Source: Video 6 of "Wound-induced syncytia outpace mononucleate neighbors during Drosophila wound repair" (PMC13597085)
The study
The authors use a single pulse of a UV laser to wound the notum (back) epidermis of living Drosophila pupae, a single-layered epithelium of diploid cells about 15–18 h after puparium formation, and film how the surrounding cells behave during repair.

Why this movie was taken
To follow actin that starts in a cell set back from the wound, about three cells from the future leading edge. Heat-shock flip-out Gal4 makes random scattered cells express actin-GFP (green), so green marks actin made in those cells only. All cell borders carry p120ctn-RFP (red/orange), an adherens junction protein. Otherwise the tissue is not described as mutant. Single panel; the first frame is labelled pre-wound, then a clock in hr:min runs from wounding, reading 00:30 in the last frame supplied. Imaging in the study was generally every 2 min for the first 30 min. W marks the wound region, at the right. Scale bar 10 µm.

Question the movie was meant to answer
What happens to the labelled actin, and to the labelled cell and its neighbours, after a nearby wound?

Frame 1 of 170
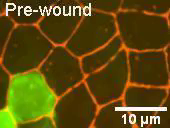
The notum epidermis is at rest here: a single layer of diploid cells whose borders form a closed polygonal mesh. p120ctn-RFP, bound to cadherin at the adherens junctions, outlines each cell about 8–10 µm across, and the mostly continuous borders indicate that neighbours are joined but remain separate compartments. Normally these junctions anchor the cortical actin that carries tension across the sheet, while each plasma membrane keeps its cell's cytoplasm to itself.

One cell set back from the future wound has switched on Gal4 and makes actin-GFP, as does a second cell beside it, away from the wound side. The reporter fills the cell and brightens in patches near its cortex, probably unpolymerised actin plus some filaments, though diffuse signal alone cannot separate the two. It stops at the p120ctn border facing the wound, and the cells beyond are unlabelled. Faint signal just past the cell's lower border may be a basal part of the cell lying under its neighbour.

This gives a clean baseline. Actin-GFP is a protein too large to cross gap junctions, so if it later appears in unlabelled cells nearer the wound, the explanation would have to be cytoplasmic mixing, such as cell fusion, or a protrusion reaching beneath them.

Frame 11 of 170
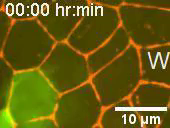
The tissue has just been wounded, and the first visible response is mechanical. Cells nearest the wound are drawn toward it, their junctions displaced by about 2 µm, while those bordering the actin-GFP cell move only about 0.5 µm. This gradient means cells are stretched as well as shifted. Probably the sheet is pulled inward as damaged cells contract or collapse, although a change in tissue height could contribute. Most p120ctn borders near the wound remain continuous, so these cells still adhere and carry tension, but a border beside the wound has thinned to near background over almost 1 µm, and the neighbouring front-cell border weakens at its lower end, so junction damage may already be starting there.

The labelled cell's actin-GFP is dimmer and more even, its cortical patches lost. That could reflect actin reorganising, but bleaching or a focus shift would look the same. Its border facing the wound is intact. Signal rises in every unlabelled cell, but in the wound-side neighbour and the lower neighbour it rises about twice as much as in distant cells, most strongly beside the donor. This could be the first trace of transfer, a basal part of the donor or out-of-focus glow. The lower border's p120ctn line now fades at one end, with actin-GFP on both sides; junction loss there is possible but unproven.

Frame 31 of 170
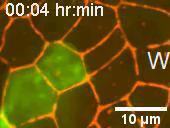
The labelled cell now shares its cytoplasm with its neighbour on the wound side, most likely by fusing with it. Actin-GFP is barely above background in that neighbour at wounding, fills it by 2 minutes and slightly exceeds the donor by 4, while the donor dims. New synthesis would be too slow, and actin-GFP is too large for gap junctions. A protrusion underneath is unlikely because the signal fills the recipient's whole outline. In the lower neighbour, by contrast, a weaker signal fades away from the donor within a few micrometres, which better fits a basal part of the donor, glow or slow leakage; other neighbours stay unlabelled.

The p120ctn border between the pair persists, so the opening probably lies in lateral membrane below the adherens junction, or is a small pore; neither is resolved. Actin-GFP then gathers in patches toward the recipient's wound-facing side, possibly newly assembled filaments, and a faint rim extends past one border, perhaps a basal protrusion.

Nearer the wound, the border that had thinned now has a gap of about 2.5 µm, and a second has parted at its lower end, suggesting local junction loss that could precede fusion or reflect damage.

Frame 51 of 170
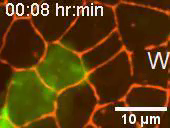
The two mixed cells keep their shared actin-GFP pool while the tissue relaxes around them. Donor and recipient are still similarly filled at 8 minutes, fitting a stable cytoplasmic connection, and the unlabelled cells on the wound side have not visibly gained signal, so mixing has gone no further. Much of the dimming is shared by the background, but the pair also loses about 15–20% of its signal above background while the labelled cell behind does not dim, so a little actin may be leaving the imaged plane.

Within the pair, actin-GFP stays concentrated at the recipient's wound-facing corner, now spilling slightly past the p120ctn line. New patches lie at the lower end of the shared border and at the donor's rear corner, where p120ctn has faded. These are probably local filament assembly, with the spill perhaps basal protrusion. The shared border persists but bows, as does the recipient's border with its rear neighbour, suggesting lower line tension or unequal pressure.

Cells nearest the wound have moved back about 1 µm, while the pair barely shifts, so the early inward pull is partly released. The gap in the p120ctn border beside the wound remains and has widened little.

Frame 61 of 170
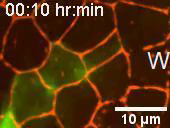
A second cytoplasmic connection has probably opened: the narrow cell between the recipient and the wound now contains actin-GFP. It was dark at 8 minutes; by 10 minutes a faint signal spans its length, strongest beside the recipient, so actin made in the donor has moved two cells toward the wound. The gain occurs while donor and recipient dim, which fits dilution into extra volume, although background dimming suggests bleaching or focus also contributes. A basal protrusion remains possible because the signal is graded, but its spread within the cell's outline favours mixing. The p120ctn border between them persists, again pointing to an opening outside the visible junction. The larger cell below has only a faint corner signal, not yet convincing.

The pair's apical outlines also narrow as their rear borders move about 1 µm woundward and the cell behind widens, perhaps through contraction of the pair. The donor's faded borders look more continuous, so focus or height probably explains their earlier fading better than lasting junction loss.

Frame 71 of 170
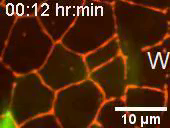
Labelled actin has now reached the wound front. A band of actin-GFP about 2.5 µm wide, absent at 10 minutes, lies just beyond the front cells' p120ctn border, roughly parallel to the wound edge, and spans the gap where a border beside the wound broke earlier. Space nearer the wound stays dark, so the band looks like a leading edge or protrusion of the front cells rather than another filled cell. It could be filaments or a dense soluble pool.

Donor and recipient have dimmed sharply, and both front cells now match them: the narrow cell keeps a faint label as its gradient flattens, and the larger cell in front of the recipient has become faintly and evenly labelled. All four stand clearly above the cells behind and above them. This fits one cytoplasmic pool diluted through four cells, with both front cells as plausible routes to the band. The strongly labelled cell behind the donor stays bright, so bleaching alone is a poor explanation, although a focal change could exaggerate the loss. The persistent p120ctn borders mean the openings are still not seen, and the lower neighbour carries some faint signal too.

Both front cells shorten from each end by about 0.5–0.8 µm as the rear cell widens further, suggesting continued local compression or contraction.

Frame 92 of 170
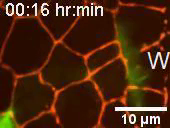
Actin at the wound front is now building into a structure. The actin-GFP band brightens by 14 minutes and again by 16, roughly tripling in total signal, so it is gaining actin as well as concentrating it. It lengthens along the front in both directions and crosses a persistent p120ctn border into the area beside it, so either another cell has joined the shared cytoplasm or a protrusion runs beneath that junction. At 16 minutes fine streaks angle from the band toward the wound, probably filament bundles in a lamellipodium or filopodia, which would help the front crawl.

Donor, recipient and both front cells still carry a similar faint label at 14 minutes, above the unlabelled cells around them, and all four fade by 16 as the band grows. That fits a shared pool draining into filaments at the front through both front cells. The openings are not resolved, some actin may pass below the imaged plane, and a labelled source outside the field remains possible.

The larger front cell's lower p120ctn border is continuous again, suggesting junction repair or a return to focus, while the gap beside the band has narrowed but not clearly closed.

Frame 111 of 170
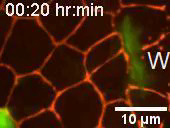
The labelled actin is consolidating at the wound front and moving forward. The actin-GFP band still sends out short, angled projections at 18 minutes, probably filament bundles in protrusions. By 20 minutes these have given way to a smoother, denser band, about 1 µm nearer the wound and no longer pressed against the p120ctn border behind it. It is about 2 µm wide, so it could be a forming actin cable or a broad lamellipodial zone; single filaments are not resolved.

Donor and recipient have faded almost to the level of unlabelled cells while the labelled cell behind stays bright, which fits continued depletion toward the front, although a focus change could contribute. The signal across the lower junction has mostly withdrawn, so a transient protrusion there now seems likelier than my suggestion that another cell had joined.

The narrow front cell widens by roughly 0.5 µm, suggesting its compression is easing. The p120ctn border above it becomes patchy beside the band, possibly junction loss or tilt out of focus.

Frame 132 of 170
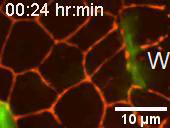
The actin at the wound front is condensing rather than spreading. Between 20 and 24 minutes the actin-GFP band narrows and becomes uneven without gaining total signal, with a bright node where it meets the p120ctn fragment on the wound side. This suggests filaments bundling into a cable, possibly under myosin-driven tension, though myosin is not labelled. The forward shift I noted has not continued: the band's lower half moves back about 0.5 µm and again touches the border behind it.

That border breaks from a fairly continuous line into p120ctn puncta, and a gap of about 1.5 µm opens in the lower junction at the band's end. Junction disassembly before or during fusion would fit, but so would tilting out of focus.

Farther back, the lower end of the donor–recipient border fades progressively, perhaps a delayed dismantling of the junction between cells that already share cytoplasm. The narrow front cell widens by roughly another 0.5 µm at its front, so its compression continues to ease.

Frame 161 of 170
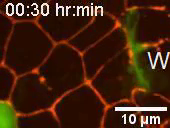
The donor and recipient are now visibly becoming one cell. Their shared p120ctn border, already thin at its lower end at 24 minutes, breaks into puncta by 26, loses most of its lower half by 28, and is reduced by 30 to a few spots, with its lower half gone. The borders around the pair stay sharp and continuous, so focus or bleaching is a poor explanation. This strengthens the fusion reading: cytoplasm mixed by 2–4 minutes, while the adherens junction was dismantled over 20 minutes later, probably by endocytosis or dispersal of cadherin complexes.

The border between the two front cells also fades, almost to background in its wound-side half. These cells earlier carried the same faint actin label, so this may be another junction being lost after fusion, but the narrow cell's opposite border dims as well, so tilt or depth contributes.

At the wound front, actin-GFP condenses further without gaining total signal. Below the node it narrows from about 2.3 to 1.7 µm near its end, with a thinner stretch of about 1 µm beside the node; its upper part resolves into fine strands, and the node persists at the wound-side p120ctn border. This looks like a junction-anchored cable, probably contractile. The front advances only about 0.5–0.7 µm.

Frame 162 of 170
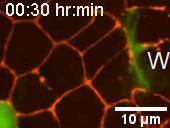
The tissue has not visibly changed: the clock still reads 30 minutes, and every p120ctn border and actin-GFP strand matches the previous frame, so this is the same time point held rather than evidence that the cells have stopped moving.

The system therefore ends with repair still under way. Donor and recipient form one compartment by every available sign, with early cytoplasmic mixing and only a few p120ctn spots left of their shared junction, while actin-GFP remains concentrated at the wound front. Both front cells carried the pair's faint label at 12–14 minutes as the band formed, so a chain of shared cytoplasm from donor to front is the likeliest route. Together these favour fusion as a way to supply actin from cells set back from the wound, but the openings into the front cells were never resolved, and a basal route or a labelled source outside the field is not excluded. Whether the strand contracts, and whether the remaining p120ctn spots disappear, cannot be judged from here.

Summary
The notum epidermis is a sheet of cells held together by adherens junctions, and after wounding it pools cytoplasm and concentrates actin at the wound front. Before wounding, the donor cell keeps its actin-GFP within its own borders. The wound first pulls nearby cells inward. By 2–4 minutes actin-GFP fills the donor's wound-side neighbour, most likely through fusion, although their p120ctn border persists. The pair shares this pool at 8 minutes. At 10 minutes label appears in the narrow front cell, and by 12 minutes both front cells carry the same faint label as the now much dimmer donor and recipient, while an actin-GFP band lies at the wound front. The band roughly triples in total signal to 16 minutes as all four cells fade, shows short projections until 18, then condenses from 20 to 30 minutes into strands with a node at a wound-side p120ctn border, probably a forming cable. Between 24 and 30 minutes the donor–recipient junction breaks down to a few spots, so the two apical outlines merge. Repair is still incomplete.

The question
Largely answered. The labelled cell probably fuses with its wound-side neighbour. Actin-GFP enters and fills that cell by frame 31 (4 minutes), remains shared in frame 51, and their p120ctn border is nearly gone in frames 161–162. The label then reaches the narrow front cell (frame 61) and, by frame 71, both front cells match the donor and recipient as a band forms at the wound front, which grows to frame 92 and condenses (frames 132 and 162). This supports delivery of actin from a set-back cell to the front through a chain of shared cytoplasm. The links to the front cells are inferred from faint, equal signal: their openings are not seen, and basal passage, focus changes or a labelled source outside the field could contribute. Bleaching alone does not explain the loss, because the labelled cell behind stays bright.

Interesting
1. Cytoplasm mixes more than 20 minutes before the p120ctn border disappears. Fusion may open lateral membrane first and dismantle junctions later. I am fairly confident of the order, not the site. Test: z-stacks with a membrane marker and a soluble dye or photoactivated GFP.

2. The bright labelled cell behind the donor stays bright and does not refill it, although they touch. Fusion may be selective, perhaps biased toward the wound. Confidence is low from one example. Test: score fusion direction across many labelled pairs.

3. Actin-GFP becomes concentrated at the front while donor, recipient and both front cells empty together. Free diffusion alone would only even it out, as it seems to do among the four cells at 12–14 minutes, so filament assembly may trap actin at the front, or flow may carry it. Confidence is moderate for accumulation and low for mechanism. Test: compare soluble GFP with actin-GFP, measure total signal through the full depth, photoconvert donor actin, and inhibit Arp2/3, formins or myosin.

